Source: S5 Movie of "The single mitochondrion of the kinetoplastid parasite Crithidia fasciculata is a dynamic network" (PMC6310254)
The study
Each C. fasciculata cell has only one mitochondrion, a branched tubular network. The authors use fixed cells at different cell cycle stages and live confocal imaging to describe the shape of this organelle and how it is duplicated and divided, in swimming cells (nectomonads) and attached cells (haptomonads).

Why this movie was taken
It follows a nectomonad undergoing cytokinesis, held in low melting point agarose. The cells express mitoGFP (green), a GFP targeted to the mitochondrial matrix; no drug treatment is mentioned. The cell outline, nucleus and mitochondrial DNA are not labelled. Single panel: each frame is a deconvolved maximum projection of a spinning disk confocal Z-stack. The anterior of the cell is on the left. Clock in mm:ss, 00:00 to 42:00, 22 frames, about 2 min apart. Imaged at 27°C. Scale bar 2 µm.

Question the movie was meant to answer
What happens to the single mitochondrion while a swimming cell divides, where and when does any change occur, and how does its timing relate to cytokinesis?

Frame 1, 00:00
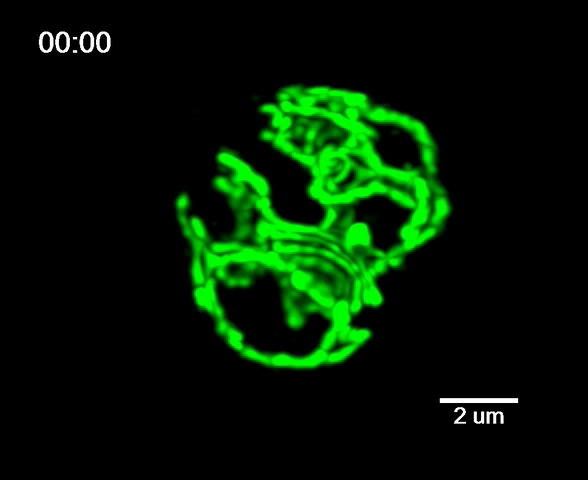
This Crithidia cell is dividing while it still appears to have a single mitochondrion, a branched network of tubules whose matrix is filled with mitoGFP. In kinetoplastids this organelle carries its genome in one place, the kinetoplast, which is physically tied to the basal body of the flagellum. Basal body separation therefore segregates the duplicated mitochondrial DNA, and the furrow then typically cuts from the anterior toward the posterior. Because a daughter cannot build a mitochondrion from nothing, the network must be enlarged, shared and finally cut. The movie asks where that cut falls and whether it comes before, during or after cytokinesis.

Division is already well advanced. The network has been apportioned into two lobes of broadly similar extent, each a cage of peripheral tubules around unlabelled space that probably holds the nucleus and other organelles. A deep cleft open toward the anterior separates the lobes, and is probably the ingressing furrow, although the plasma membrane is unlabelled. At the base of the cleft, tubules still seem to bridge the lobes, with further contacts toward the posterior, and several parallel tubules run along the inner side of one lobe. Matrix continuity looks likely, but tubules overlapping in depth would look the same in this projection.

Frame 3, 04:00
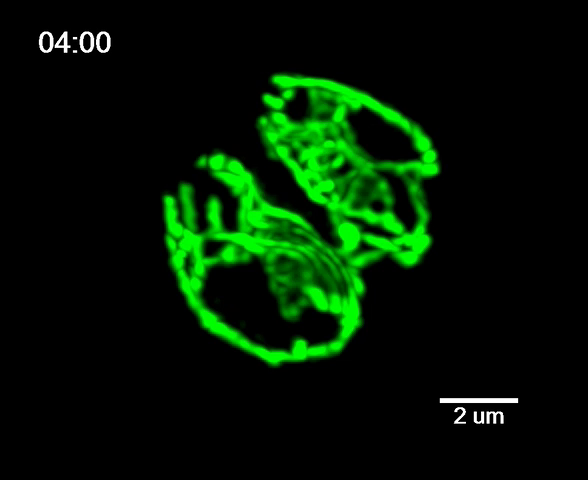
The furrow is probably advancing toward the posterior, confining the connection between the two mitochondrial lobes to a smaller region. Most of the change comes after 02:00: the broad cleft becomes a long, narrow slit, and the lobes' inner edges now run nearly parallel. The slender tubule that spanned the cleft base at 00:00 and 02:00 no longer clearly reaches the other lobe. It may have been cut, retracted or swung posteriorly, and some of the apparent deepening could be the daughters rotating.

The lobes still meet near the posterior, beside a persistent matrix-filled swelling, where a tubule seems to run from one to the other. So complete mitochondrial division is not shown, and cleavage appears to be well under way before it. In trypanosomes, final mitochondrial fission requires a dynamin-like protein; whether it acts here cannot be seen. Elsewhere the tubules rearrange within minutes, including the bundle lining the cleft, so the network stays dynamic while it is partitioned.

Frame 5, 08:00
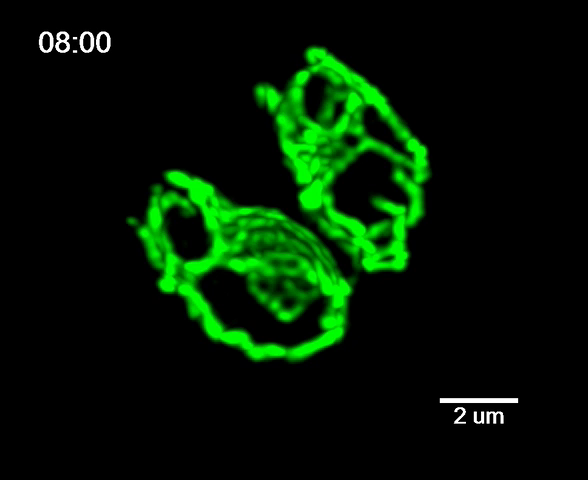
The daughters have become two nearly separate mitochondrial domains, joined only near the posterior, where the bridge has thinned sharply. The stout tubule reaching between the lobes at 04:00 is replaced by 06:00 with a faint thread, and at 08:00 a trace of mitoGFP still seems to span the gap. A tubule this dim probably holds little matrix, as expected if it is being stretched or constricted before fission, but a broken end overlapping the other lobe could look similar.

The cleft reaches almost to the posterior by 06:00, then the anterior ends swing apart while the posterior ends stay close. The daughters are probably pivoting on a remaining posterior cell bridge, so mitochondrial partition is nearly complete while cytokinesis is still unfinished. The matrix-filled swelling stays with one lobe and now lies well anterior to the link, so it is unlikely to mark the division site.

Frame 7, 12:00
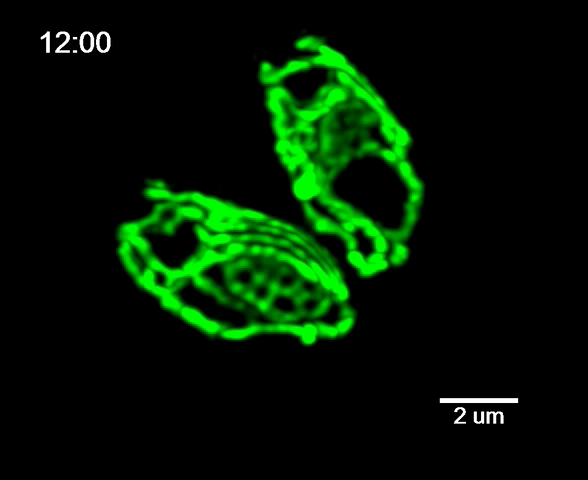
The mitochondrion has probably completed its division before the daughter cells part. The faint mitoGFP thread that spanned the posterior gap at 08:00 is gone by 10:00, and at 12:00 the facing tubule ends are separated by a clear dark gap. Final fission therefore probably fell between 08:00 and 10:00, at the last posterior link, although a tubule too thin to hold detectable matrix could persist. The daughters keep their V arrangement, with posterior ends close together, as expected if an unlabelled cell bridge still holds them and abscission is yet to come.

Each new mitochondrion goes on remodelling. In one daughter, a dim area perforated by round holes spreads across the interior by 12:00, while the parallel tubules lining the cleft persist. This is probably a thin fenestrated sheet, though closely packed tubules could look alike. A similar dim patch appears in the other daughter. Such sheets may be intermediates that open into tubules, but that conversion is not shown here.

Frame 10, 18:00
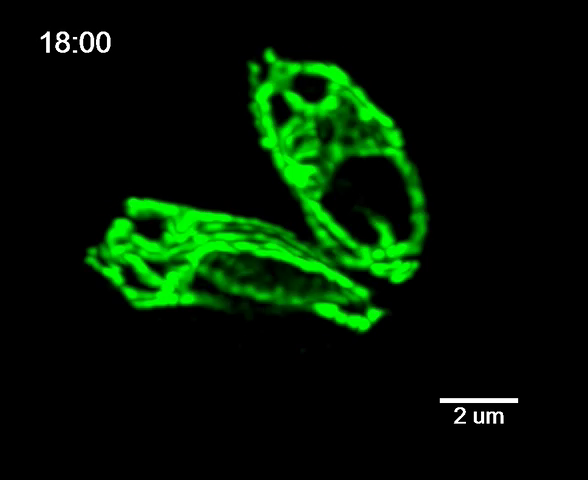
The daughters begin to lengthen as mitochondrial remodelling continues, and they probably remain joined, since they keep their V arrangement with posterior ends about 1 µm apart. The slimmer daughter's network stretches from about 6.5 to 7.8 µm and its sister's from 6.3 to 6.9 µm, perhaps as the cells regain an elongated swimming shape, though tilting would also change their apparent length. At 14:00 a dark gap still separates the two mitochondria along the whole cleft, supporting earlier fission. At 16:00 their tubules touch in projection anterior to where the last link lay, and more broadly by 18:00, probably because the daughters press together or overlap, though re-fusion cannot be excluded.

In the slimmer daughter, the outer peripheral tubule thins by 14:00 and appears broken by 16:00. The posterior remnant then shortens to a stub, as expected if a cut end retracts, though cell rotation or a segment too thin to detect could contribute. Fission may therefore also reshape the network within a daughter. The perforated sheet's holes become less distinct while its dim area persists, so it has not visibly resolved into tubules. In the other daughter, a short branch extends from the posterior into the unlabelled space, and the matrix-filled swelling persists.

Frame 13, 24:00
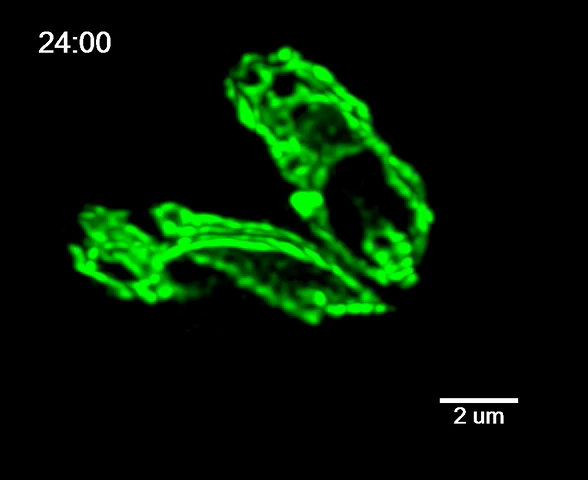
The two mitochondria keep remodelling by tubule branching and probably fusion, while the daughters lengthen further, hold their V arrangement and show no evident abscission. In the broader daughter, the short posterior branch lengthens through 20:00, curls into a hook by 22:00, and by 24:00 appears as a small ring, probably because its tip has fused with a neighbouring tubule. A branch curling in depth would look similar. Nearby, the outer peripheral tubule now appears as two parallel strands, perhaps by lengthwise splitting, although cell rotation could also resolve two tubules that had overlapped.

The daughters' facing tubules still touch partway along the cleft. Contact weakens at 20:00 and strengthens again by 24:00, while the cleft stays dark at its posterior end. This fluctuating signal, dimmer than either tubule, suits two mitochondria lying side by side, although re-fusion cannot be excluded. The matrix-filled swelling keeps its size, about 0.6 µm across, and stays against the network. In the slimmer daughter, the outer tubule remains interrupted and a free anterior tubule shortens, ending in a small loop. Its network now spans about 8.4 µm and its sister's 7.3 µm.

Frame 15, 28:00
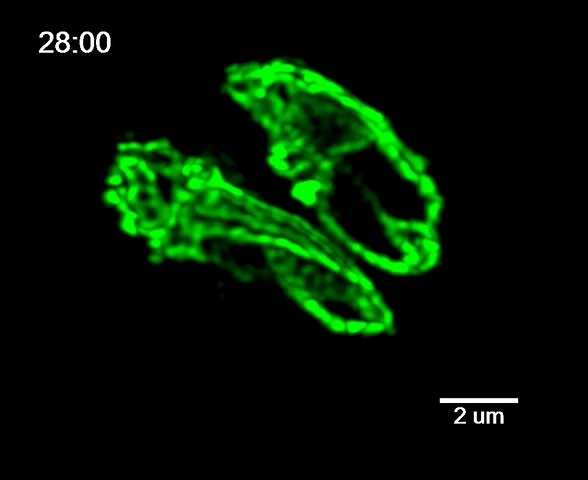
The slimmer daughter swings and rolls against its sister, and their mitochondria probably stay separate. Most of this comes after 26:00. Its anterior turns toward its sister, narrowing the V from about 40° to 18°, and its tubule bundle fans into several distinct strands, as expected if the cell rotates about its long axis. Its flagellum may drive this, but it is unlabelled. The posterior tips move from about 1 to 2 µm apart, so any remaining cell bridge is flexible or the cells are already sliding past each other. The facing tubules still touch faintly partway along the cleft, but a dark gap toward the posterior favours completed mitochondrial fission.

The turn gives a new view of the slimmer daughter's network. A faint arc now nearly spans the interrupted outer tubule, so the earlier "break" may have been partly a thin or hidden segment, or may be rejoining. The looped free end now abuts the anterior network, through fusion or overlap.

In the broader daughter, two outer strands remain distinct along the anterior half but run together farther back, so overlap of two tubules explains them as well as lengthwise splitting does. The posterior ring opens into a looser loop, with a thin branch reaching into the unlabelled space.

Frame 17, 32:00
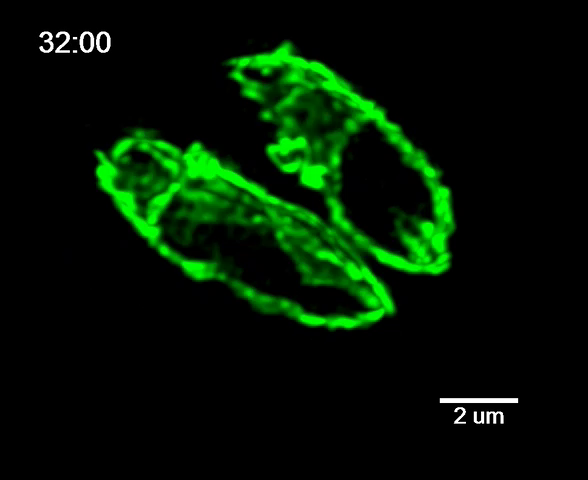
The slimmer daughter now has a complete peripheral loop, while the cells remain close and their mitochondria probably remain separate. By 30:00 its faint, interrupted outer arc has been replaced by a stout tubule running from the anterior network to the posterior tip, and this persists at 32:00 with small matrix-filled thickenings. The loose ends may have fused, refilling the strand with matrix. Because the cell was rolling, a tubule hidden along its flank could also have swung to the edge, so the retraction after fission suggested at 18:00 is less certain.

The parallel strands lining the cleft draw into a tighter cord by 32:00, beside dim sheet-like areas, through further rolling or bundling. In the broader daughter, the thin posterior branch has withdrawn by 30:00, leaving a short tuft, so this side branch was transient. The daughters now lie almost parallel, and their facing tubules are pressed together in projection along part of the cleft. A dark gap remains toward the posterior and no distinct bridge is evident, so overlap is likelier than re-fusion. Abscission is not evident.

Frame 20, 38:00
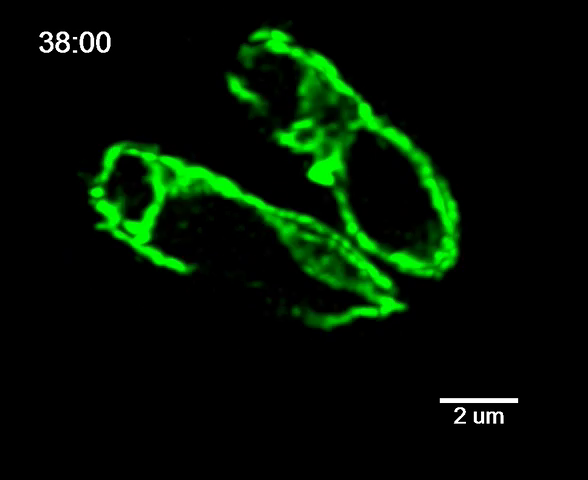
The slimmer daughter's peripheral loop opens again, so the completed loop at 30:00–32:00 was transient. Its outer tubule dims midway by 34:00, is reduced to traces by 36:00, and at 38:00 leaves two well-separated stubs. Thinning followed by fission would explain this order, and a second opening in the same region suggests repeated cutting and rejoining. However, the cell also swings back from its sister by 34:00, so rolling could carry the strand out of profile, or a link may persist with too little matrix to detect.

The same cell loses much of the dim sheet-like signal from its anterior interior, leaving a clearer tubule loop there, while the posterior sheet beside the cleft persists. The broader daughter's anterior network also opens, leaving an apparently isolated segment by 38:00, and its posterior tuft fades. Sheets may be consolidating into tubules, although bleaching would hide dim regions first.

The two mitochondria probably stay separate: their facing tubules touch in projection partway along the cleft, but it stays dark toward the posterior end. The daughters' posterior ends remain close, so abscission is still not evident almost half an hour after probable mitochondrial fission.

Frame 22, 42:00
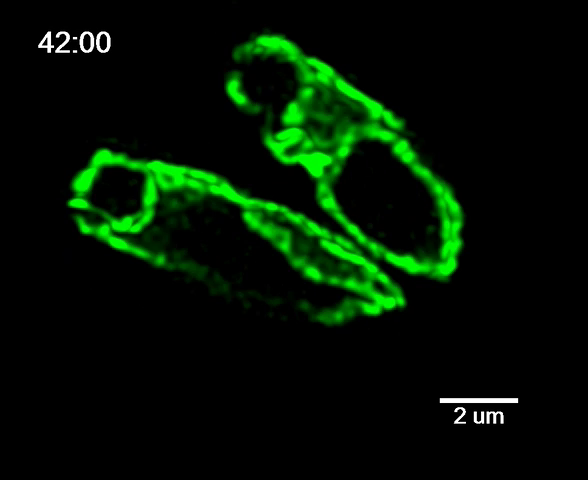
The movie ends with two probably separate mitochondria still remodelling, while abscission is not evident. The facing tubules meet partway along the cleft, more faintly by 42:00, with a dark gap toward the posterior, and the daughters' posterior ends stay about 1.3 µm apart. Mitochondrial division therefore probably occurred at the last posterior link, late in furrowing, and preceded final cell separation by at least 32 minutes, if an unlabelled cell bridge remains. If the agarose merely holds already separated sisters together, the interval would be shorter.

In the slimmer daughter, the posterior sheet beside the cleft gains a distinct, beaded tubule along its inner edge by 42:00, leaving its interior dimmer. This is the best evidence here that sheets can resolve into tubules, though rolling could turn a sheet edge-on. The outer stub looks nearly detached at 40:00, then meets the anterior loop again at 42:00, with faint matrix signal trailing across the gap, so the 38:00 opening may not have been a complete cut.

In the broader daughter, a faint strand now approaches the anterior segment, so it may never have been isolated. The matrix-filled swelling persists.

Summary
Crithidia must enlarge its single mitochondrion, share it and cut it so that each daughter inherits one. At 00:00 furrowing already seems advanced: the mitoGFP-filled network forms two lobes around an anterior cleft, apparently bridged at its base and toward the posterior. By 04:00 the cleft is a narrow slit, and the connection is confined to the posterior. It thins to a faint thread by 06:00–08:00 and is gone at 10:00, as expected if a stretched or constricted tubule undergoes fission. At 06:00 the two lobes hold nearly equal mitoGFP signal in projection. The daughters then form a V of about 40–50°, lie almost parallel at 28:00–32:00 and reopen to about 30°, with posterior ends within about 2 µm throughout, probably still joined by an unlabelled bridge. From 10:00 to 42:00 their networks lengthen from about 6 µm to 9 and 8 µm. From 16:00 their facing tubules touch in projection partway along the cleft, more likely side-by-side contact than re-fusion because the cleft stays dark at its posterior end and the contact fluctuates. Both mitochondria keep remodelling: dim perforated areas, probably sheets, appear and partly clear, side branches grow and withdraw, and the slimmer daughter's outer tubule repeatedly seems to open and close. Cell rolling complicates these changes.

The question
Partly answered. The mitochondrion is shared between the daughters as the cleft deepens, and its last visible link lies near their posterior ends. That link thins from 04:00 to 08:00 and is absent at 10:00, and the gap is dark along the whole cleft at 10:00 and 14:00, so division probably finished between 08:00 and 10:00, late in furrowing and before abscission. In Leishmania too the mitochondrion is the last organelle to divide, but half of the cells in the stage when the furrow first appears already have two (PMC10927142). The closely apposed posterior ends through 42:00 suggest an interval of at least 32 minutes. However, the plasma membrane is unlabelled, abscission is never seen, agarose could hold separated sisters together, and a tubule too thin to detect could persist. Later contact prevents a strict test of separation after 16:00. The start of partition precedes the movie, and this is one cell.

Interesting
First, a compact matrix-filled swelling, about 0.6 µm across, persists in only the broader daughter, beside the cleft, from 00:00 to 42:00. A similar bright body lies in the flagellar half of an undivided swimming cell in the same study, so such bodies need not arise from division. It could be a specialised region, perhaps near the kinetoplast, or a stress-induced swelling. Its persistence is clear but its identity is unknown; mitochondrial DNA and basal body labels with correlative electron microscopy would test this.

Second, the dim perforated areas may be sheets that resolve into tubules, most suggestively beside the slimmer daughter's cleft by 42:00. In an attached cell of the same study, a perforated sheet also appears to give way to sparser tubules. Confidence is low to moderate, because rolling and bleaching could mimic this. Electron tomography and faster volumetric imaging with a membrane marker would help.

Third, the slimmer daughter's outer tubule looks interrupted by 16:00, complete at 30:00–32:00 and open again by 38:00. Fission and fusion may reshape each new network after division. Confidence is low to moderate; local matrix photoactivation would test continuity, and depleting the dynamin-like protein would test whether these cuts share its machinery.

